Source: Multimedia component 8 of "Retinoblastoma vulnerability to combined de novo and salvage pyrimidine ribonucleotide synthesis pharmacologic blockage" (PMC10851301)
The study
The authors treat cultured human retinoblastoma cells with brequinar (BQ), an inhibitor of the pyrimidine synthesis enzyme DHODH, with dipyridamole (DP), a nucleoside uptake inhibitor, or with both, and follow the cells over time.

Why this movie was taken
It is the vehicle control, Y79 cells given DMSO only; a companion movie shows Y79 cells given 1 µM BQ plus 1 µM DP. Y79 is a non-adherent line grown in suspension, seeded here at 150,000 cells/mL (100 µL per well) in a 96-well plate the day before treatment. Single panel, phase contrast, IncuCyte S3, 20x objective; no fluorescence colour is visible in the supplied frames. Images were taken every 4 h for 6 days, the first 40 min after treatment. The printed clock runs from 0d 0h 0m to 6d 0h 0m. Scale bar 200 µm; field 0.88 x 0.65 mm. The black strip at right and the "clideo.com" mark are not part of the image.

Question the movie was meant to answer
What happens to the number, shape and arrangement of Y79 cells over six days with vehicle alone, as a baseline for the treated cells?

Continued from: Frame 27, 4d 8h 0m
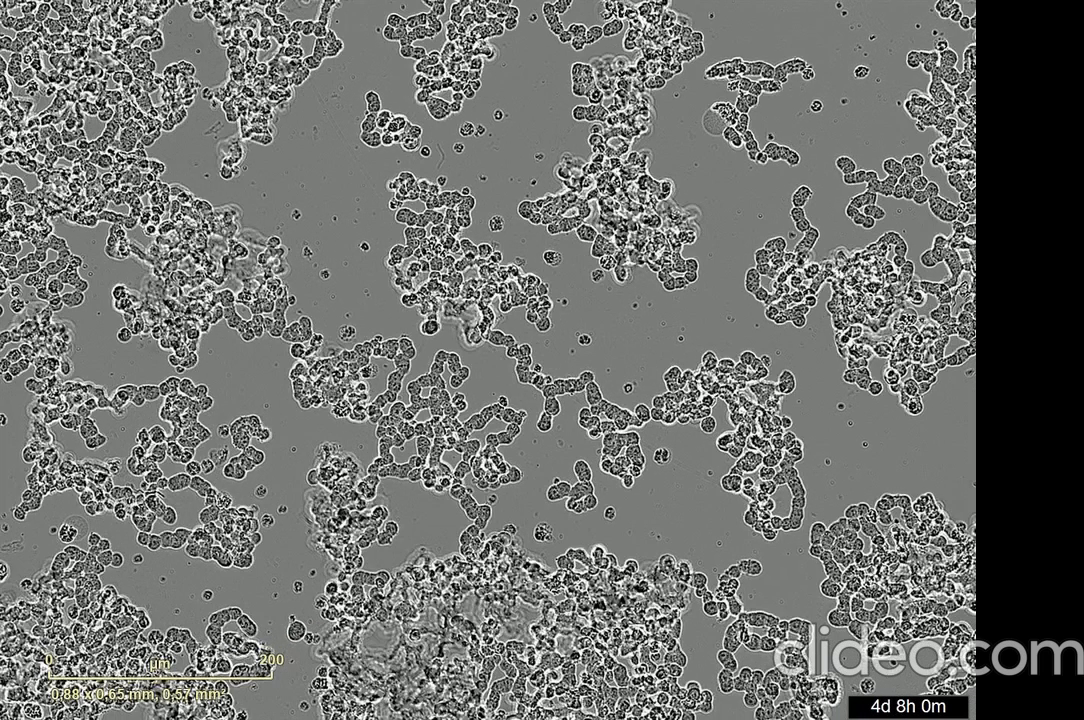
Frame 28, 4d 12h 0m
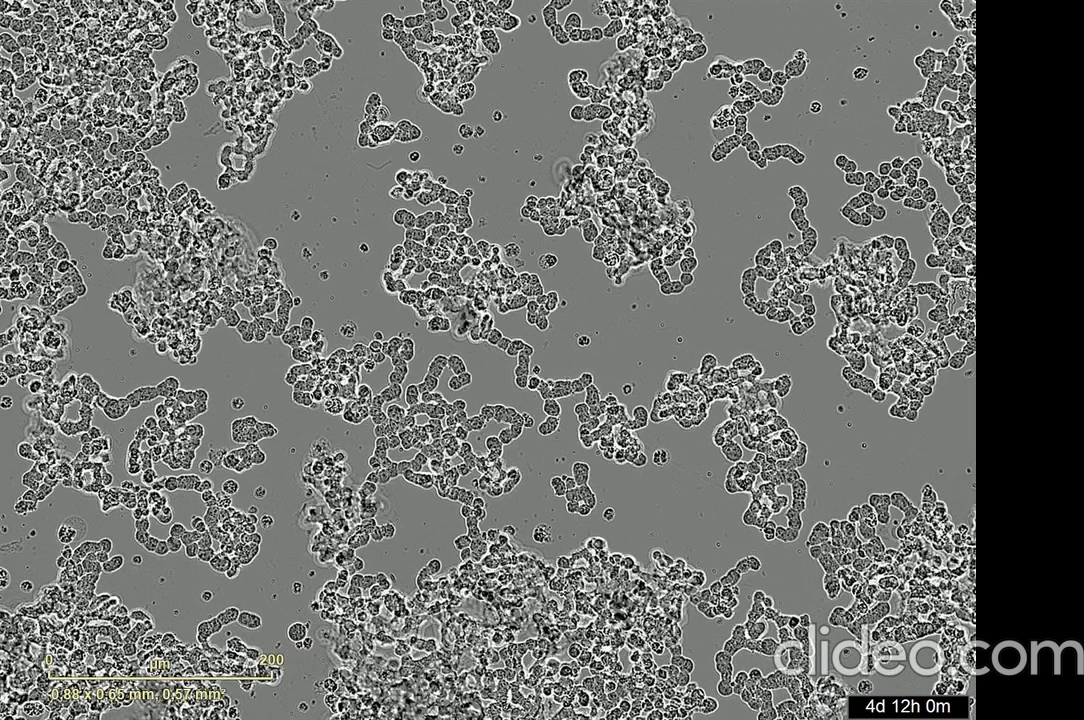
The Y79 cells are mostly tightening contacts within existing groups, while some height and reach is lost again. The ring hanging from the zigzag chain collapses into a clump of overlapping cells, and the small isolated three-lobed group below it packs into a block with a pinhole opening. Folding of flexible contacts explains this better than division, although daughters could be adding bulk.

The bottom mass returns largely to focus, with more distinct cells and a short row projecting from its upper edge. Much of its earlier blur was therefore probably loosely raised cells settling back, rather than stable stacking. The left-hand clump stays hazy, so this is not culture-wide. The zigzag's junction with the group to its right narrows to a near-gap, suggesting that this young contact is weak.

In the upper-right group the pale sphere is gone, but the granular body that carried it is still there. The bleb therefore probably burst, detached or was drawn back in, and the cell's death is not yet shown. Its neighbours remain joined.

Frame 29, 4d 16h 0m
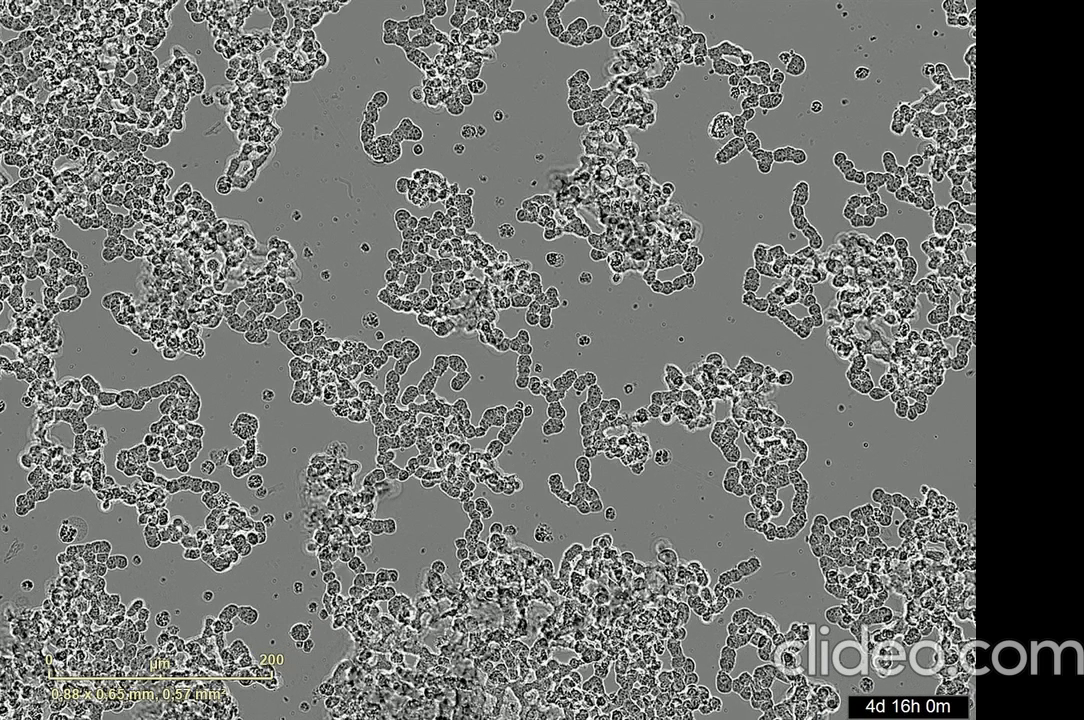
The Y79 groups are loosening and refolding at once, so the tightening I stressed last time was partly temporary. The isolated block with a pinhole, below the zigzag chain, unrolls into a hooked string; a small triangular ring near the top opens into a hook; and a compact pair of lobes on the left becomes a ball on a narrow stalk. Because these groups stay isolated, their own flexible contacts must permit the change, probably with cell pulling or drift acting on them; division alone would not unroll them.

The clump above the bottom mass opens at its base into two short chains around a gap but remains attached, while its contact with the central lattice is clearer. Haze recedes over the left-hand clump and returns over part of the bottom mass, so cell height still fluctuates.

In the upper-right group, one arm tip separates while the other end appears to reach the large column beside it, so this group too is being drawn into the network. Its granular cell has rounded up again within a pale rim, so it outlived the loss of its bleb. Loss remains scattered.

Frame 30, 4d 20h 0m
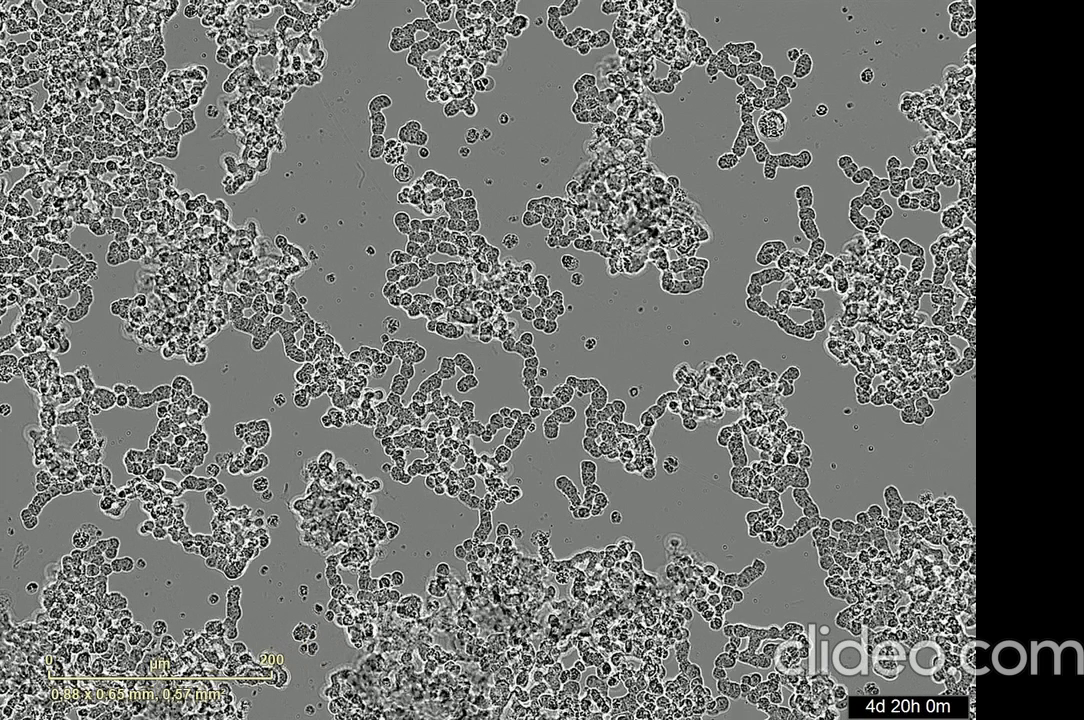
Y79 contacts are still breaking and re-forming, with more cell groups tying into the network to the right. A short row of cells now bridges the zigzag chain and the group beside it, so that near-gap did not become a lasting break. That group's lower loop also reaches the lower-right mass, and an arm of the central lattice meets the tail of the star-shaped arch. Movement of flexible chains explains such 4 h contacts better than division alone.

The clump above the bottom mass pulls clear of the central lattice, so the contact I called clearer last time was temporary, although the lattice keeps its own chain down to the mass.

The isolated hook near the top splits into a rod and a small cluster, with knobbly cells where its bend lay. A failing cell may have broken the link, though simple detachment fits too. In the upper-right group, a granular, pale-rimmed sphere much larger than its neighbours suggests continued swelling, still without widespread death.

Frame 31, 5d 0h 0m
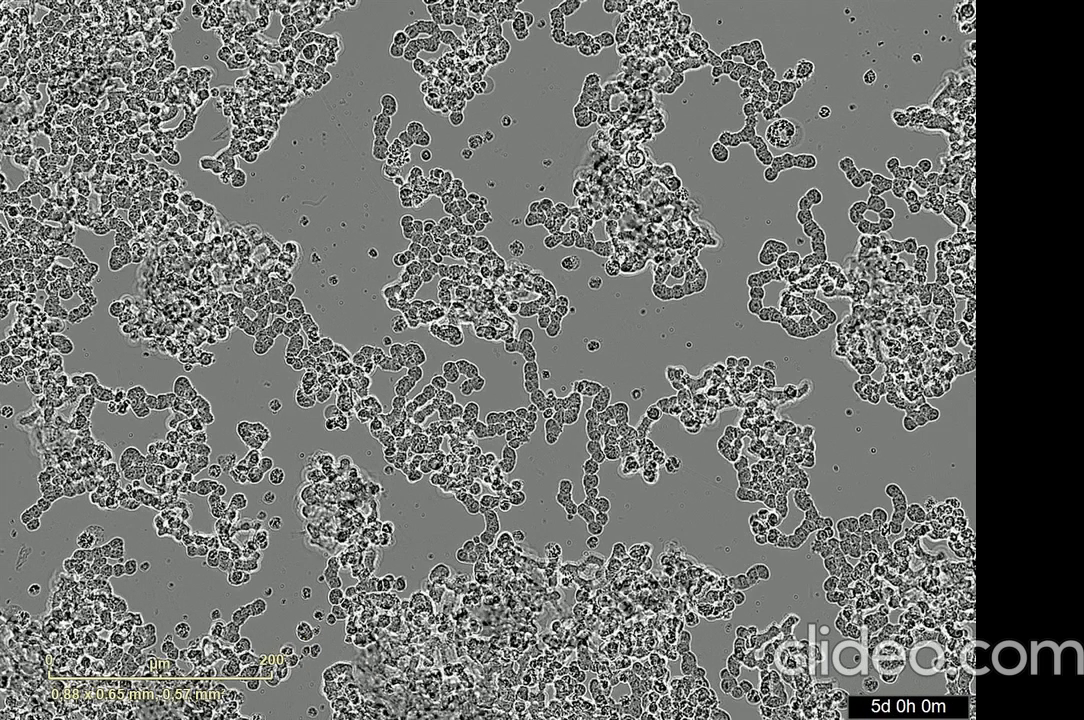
Y79 adhesion is drawing isolated fragments into the network, and some broken links re-form. The hooked string below the zigzag chain, isolated at 4d 20h, now hangs from it by a row of cells continuous with its right arm. Unfolding and drift probably closed most of the gap, although daughters could have added a cell or two. Near the top, the rod and small cluster have rejoined and now appear to touch the central star-shaped arch through knobbly cells. That split was therefore temporary, and failing-looking cells can still sit at a contact.

Existing links last while their arms reshape: the central lattice's arm packs into a double row beside the arch's tail, and the bridge right of the zigzag holds.

In the upper-right group, the granular body of the outsized cell stays about 26 µm across, roughly twice a normal cell, while a pale cap bulges from one side, probably because a failing cell is losing volume control. A similar ringed cell shows at the edge of the large column nearby, and a knobbly cell on the top-middle clump carries a pale bleb. Loss remains scattered.

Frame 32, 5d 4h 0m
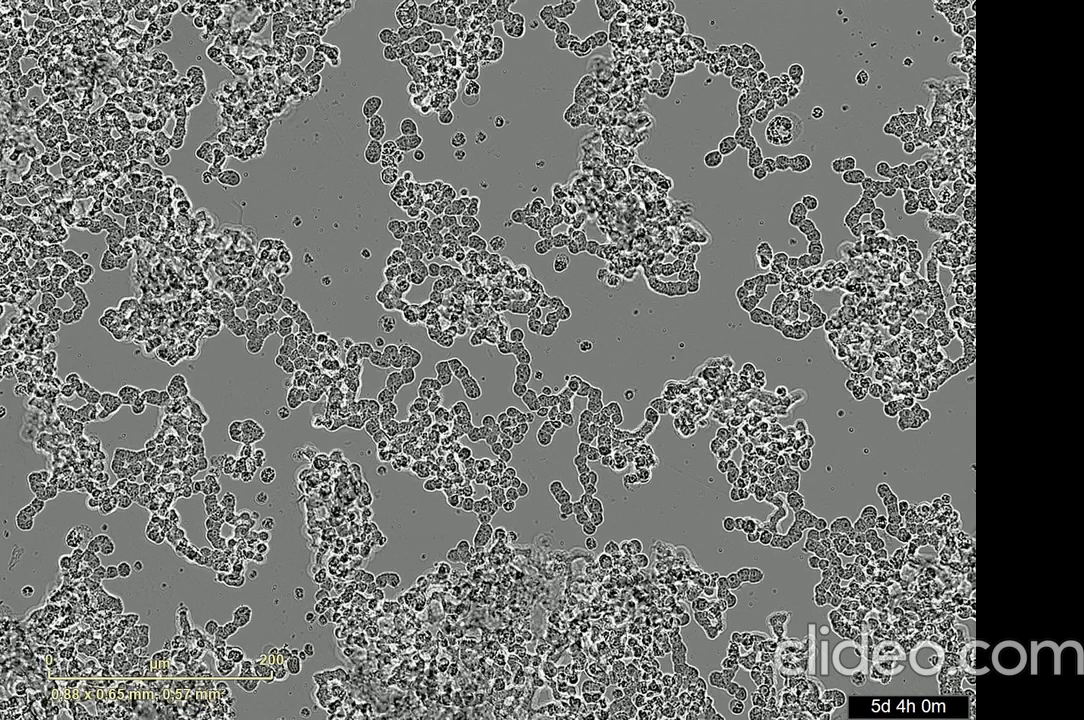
The Y79 network is shuffling its contacts rather than gaining an obvious burst of cells. The clump above the bottom mass relaxes from a rounded, hazy ball into a longer column in which more cells come into focus, and its narrow waist broadens where it meets the mass. Raised cells probably settled and slid past one another; proliferation could add to the bulk but is not needed to explain this within 4 h. The bottom mass keeps a hazy upper centre, so cells there probably remain raised.

The central lattice's curled upper hook opens into a bent arm, its contact with the star-shaped arch's tail narrows almost to a gap, and its chain to the bottom mass pinches where it meets the lattice. The bridge right of the zigzag holds but becomes a slimmer, smoother strand, consistent with pulling on the contact.

In the upper-right group, the granular sphere persists with its pale cap and no clear further growth, suggesting slow failure. The knobbly cell on the top-middle clump now carries a pale bleb about a cell wide, probably a second failing cell, while the ringed cell on the nearby column is no longer distinct.

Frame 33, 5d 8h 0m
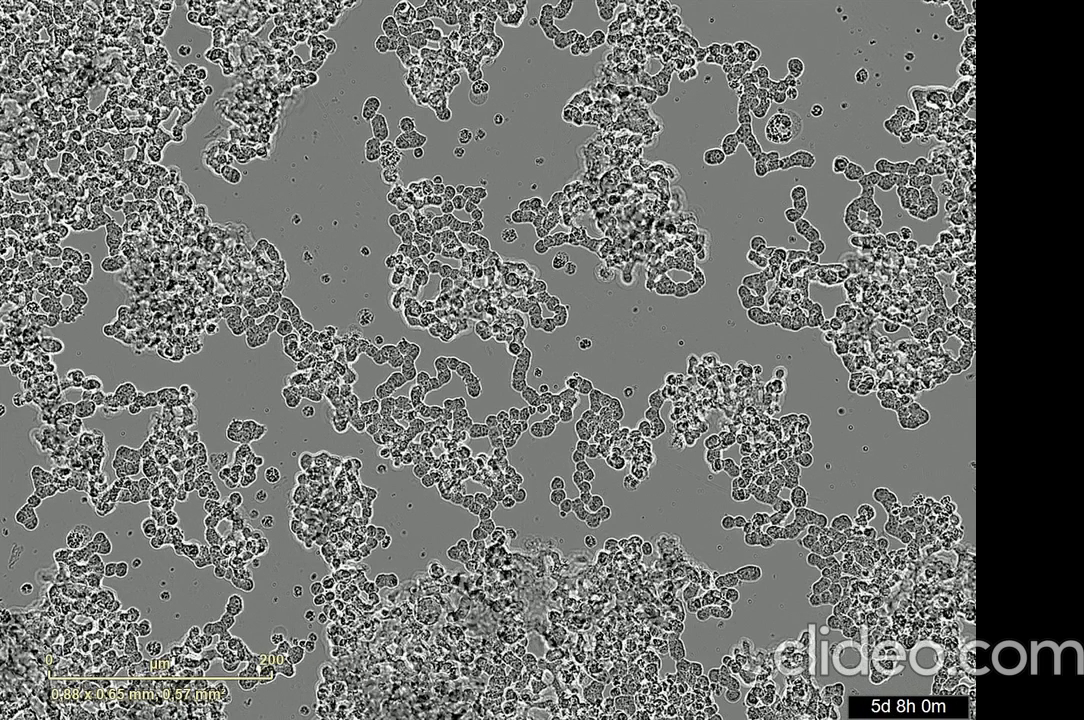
Y79 cells are rounding up and stacking again in several aggregates, so the settling I described at 5d 4h was temporary. The column above the bottom mass draws back into a plump head on a narrow neck, still attached. The left-hand clump becomes more crowded and blurred, with a hazier left margin, while the windowed group right of the zigzag pulls its outstretched tip into a compact block. Cohesion and cell pulling probably draw these cells inward, hiding some from a count.

Contacts elsewhere open or strengthen. The central lattice's near-gap fills with a row of cells joining the zigzag chain, so that junction recovers rather than fails. On the right, a window widens between the tailed loop and its neighbouring clump.

These shifts need no burst of division in 4 h, though slow proliferation may continue beneath them. The granular sphere in the upper-right group persists almost unchanged, and loss stays scattered.

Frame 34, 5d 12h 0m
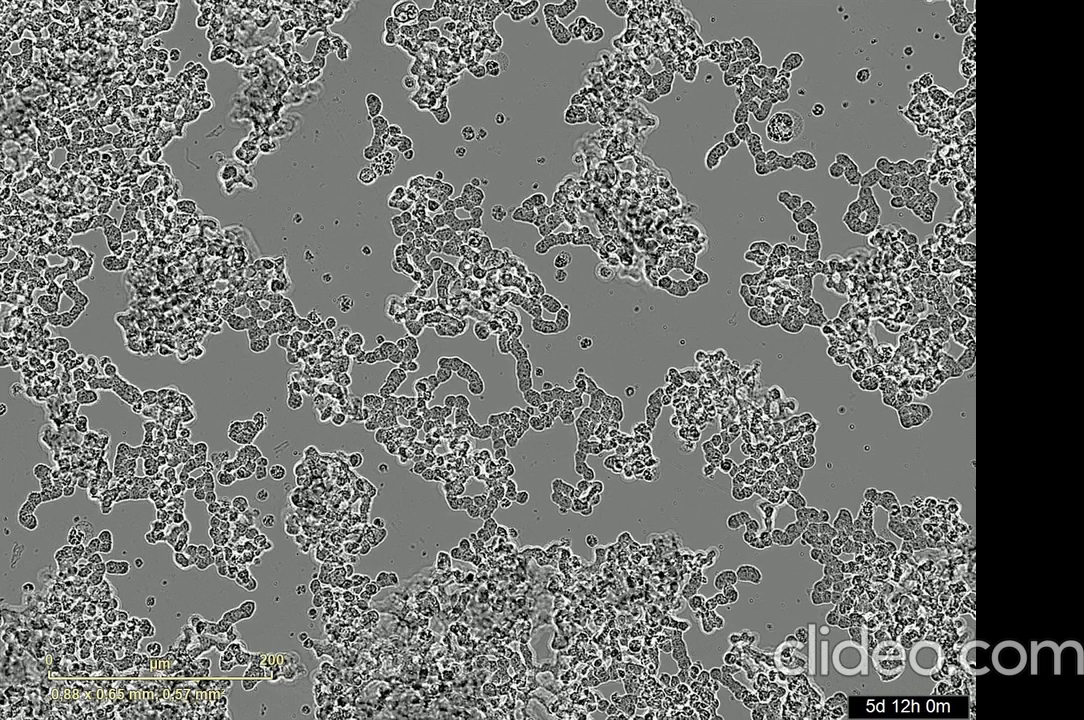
Tension and lifting are now reshaping the Y79 aggregates more than growth is. Covered floor, which had risen through the first five days, has levelled off at just under 60% although open floor remains. Division may be slowing as the medium ages, or new cells may be adding height instead of area; the frames cannot say which. The hanging clump at the top left loses its compact, in-focus body: its cells blur and its lower end draws out into a thin tail, with one small group of cells almost detached at the tip. The cells probably rose off the floor and pulled on a weak contact, though drifting debris or a failing tip cell could contribute. The row on the left that spans two groups becomes a straighter, smoother rod, also consistent with stretching.

The rod and small cluster near the top part from the star-shaped arch, taking the knobbly cells with them. That contact, which I described at 5d 0h as rejoining the network, was therefore temporary. Elsewhere contacts tighten: the string below the zigzag curls into a compact knot, while the zigzag's bridge to its right holds.

The granular sphere in the upper-right group persists, with no wave of death.

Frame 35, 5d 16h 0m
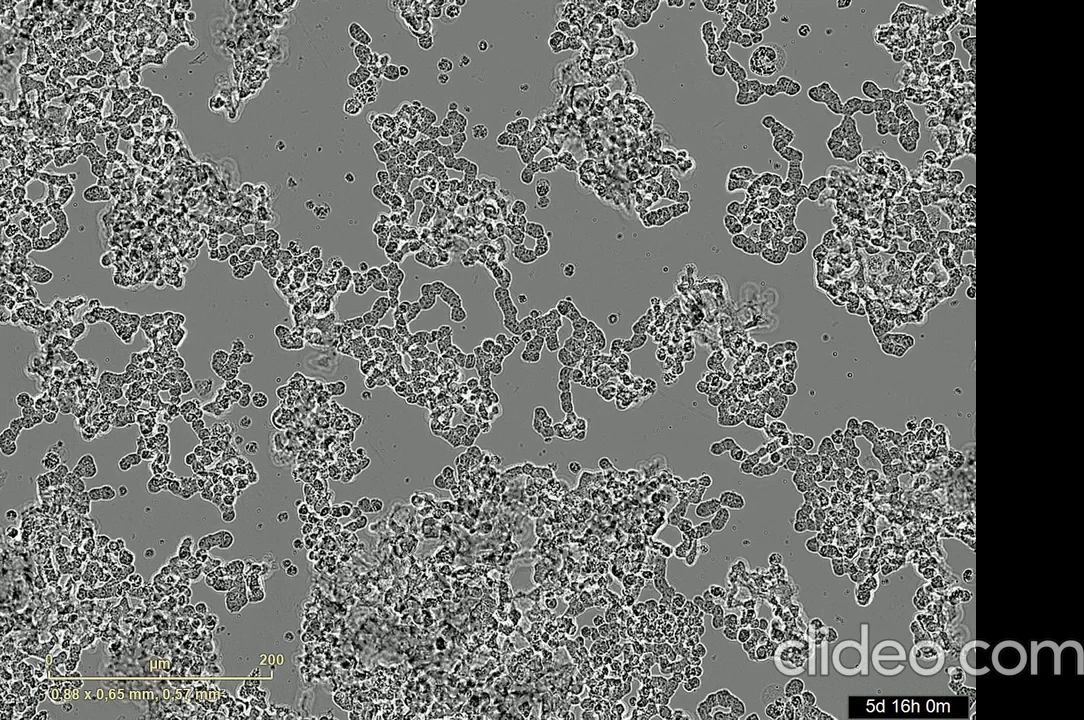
The Y79 cells keep exchanging contacts without losing the network, now loosening more than packing. The group to the right of the zigzag chain spreads into two lobes around a gap, and cells along its upper edge blur as they lift off the floor, yet its bridge to the zigzag holds. The knot below the zigzag uncurls into a hook, and the zigzag's broad body opens between its arms. Cells probably slide on flexible contacts, or are pulled by raised neighbours. The link from central lattice to bottom mass thins to a near-point.

Adhesion gains elsewhere: the small chain beside the bottom mass closes a loop against it. Its plump paired cells could include recent divisions, but 4 h sampling cannot show this. The field has shifted, so new crowding at its lower margin is not growth.

The hanging clump keeps its tail tip, so stretching has not yet shed those cells. The granular sphere persists, and death remains scattered.

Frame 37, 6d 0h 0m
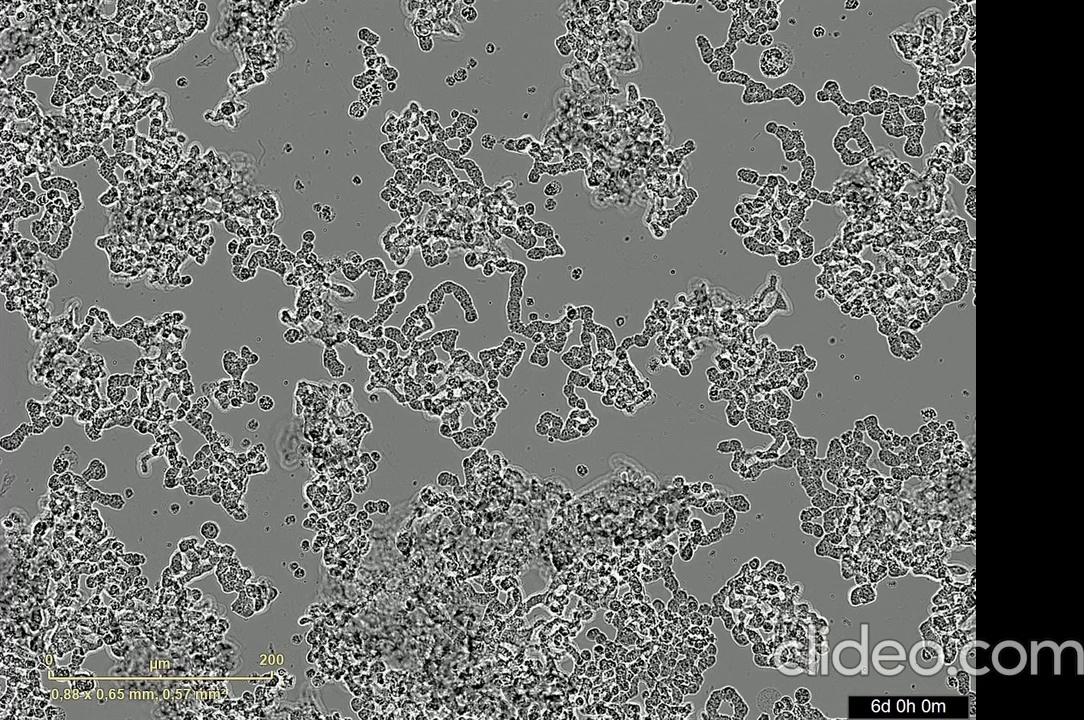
Y79 cells end the six days as a dense, living network that still rearranges, rather than as settled spheroids. The bottom mass draws its upper cells into thicker, blurred mounds, while a window near its centre that had opened over the previous half day widens by 5d 20h and partly closes at 6d 0h. Cohesive cells probably pull together and pile up, tearing weak contacts between them, though lifting by drift could contribute. The thinned link from the central lattice to the bottom mass no longer shows a clear cell bridge.

Elsewhere, raised cells settle: the hazy fringe on the group right of the zigzag gathers into a sharp forked arm. The hook below the zigzag curls almost closed, and the hanging clump keeps its tail tip.

The granular sphere persists and death stays scattered. Covered floor is about four times that at the start, from roughly 15% to 58% of the same patch, which joining cannot produce, so net proliferation with vehicle is well supported, as expected with both pyrimidine routes open. Coverage has not risen over the last half day. Stacking hides cells, so this gives no exact count or late doubling time, and this well alone cannot test pyrimidine dependence.

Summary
Y79 cells lack the RB1 brake on S-phase entry and hold one another rather than spreading on plastic, so population growth and cohesion together shape the culture. At 0 h, singles, pairs and short chains lie among many knobbly cells and fragments. Lone cells then divide in place, one making a doublet by 4 h and a four-cell chain by 1d 4h, while neighbours join into smoother cords and rings by 20 h and branches and lattices by 2d 8h. By 3d 4h a lattice that touches no large neighbour has grown about 1.5-fold in 20 h, so division contributes alongside merging.

From about 3d 12h, groups fold, reopen and trade contacts within 4 h, while flexible arms tie much of the field into a network by 4d 0h. Junctions break and return, and raised cells sometimes settle, so the aggregates behave as loose, living material. Covered floor rises from about 15% to 58%, levelling off after about 5d 4h. At 6d 0h the aggregates are dense, branched and partly stacked, and probable deaths remain scattered. Cell pulling and drift probably move the groups; inside them, 4 h sampling cannot separate division from joining.

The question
Largely answered. Arrangement is clear: scattered cells and short chains (0 h) become networks and thick clumps (3d 12h, 4d 8h), then a crowded, partly layered network without settled spheroids (5d 4h, 6d 0h). Shape is fairly clear: many cells stay rounded but flatten against neighbours, and knobbly cells become a visible minority. Number is supported but not counted: covered area in one fixed patch grows about fourfold, doubling in roughly 45 h over the first 40 h, slowing from about day 4 and flat over the last half day. Stacking makes this an undercount, and whether the plateau is slower division or added height is unknown. The culture shows no general collapse with vehicle. In the companion movie with BQ plus DP, which starts sparser, covered area rises only about 1.5-fold by 1d 20h and then stops, so this well is a usable baseline.

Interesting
Chains stay one or two cells wide for days, even at 6d 0h, although cohesive cells might be expected to ball up. The lone cell that became a row of four shows that daughters can stay joined end to end, so division along the chain or incomplete separation builds some of it; adhesion restricted to opposite poles may help. The pattern is clear, its molecular cause a guess. Image membrane, cadherin and midbody markers every few minutes.

Knobbly cells are common at 0 h, and some pairs and chains turn smooth within 4 h while many loners persist. Contact may aid recovery, or healthier cells may join more readily. Confidence is low, because few individuals were followed. Track single cells with annexin V and a dead-cell dye, with and without cadherin-blocking antibody or calcium removal.

One cell in the upper-right group is already outsized on day 1, carries a pale rim by 3d 12h, makes and loses a large bleb around 4d 4h to 4d 12h, and persists to 6d 0h as a granular sphere with a body about 26 µm wide, if it is the same cell throughout. Its early size favours a giant, perhaps polyploid cell that fails slowly, though engulfed neighbours or necrosis remain possible. DNA and membrane dyes with confocal imaging would distinguish them.

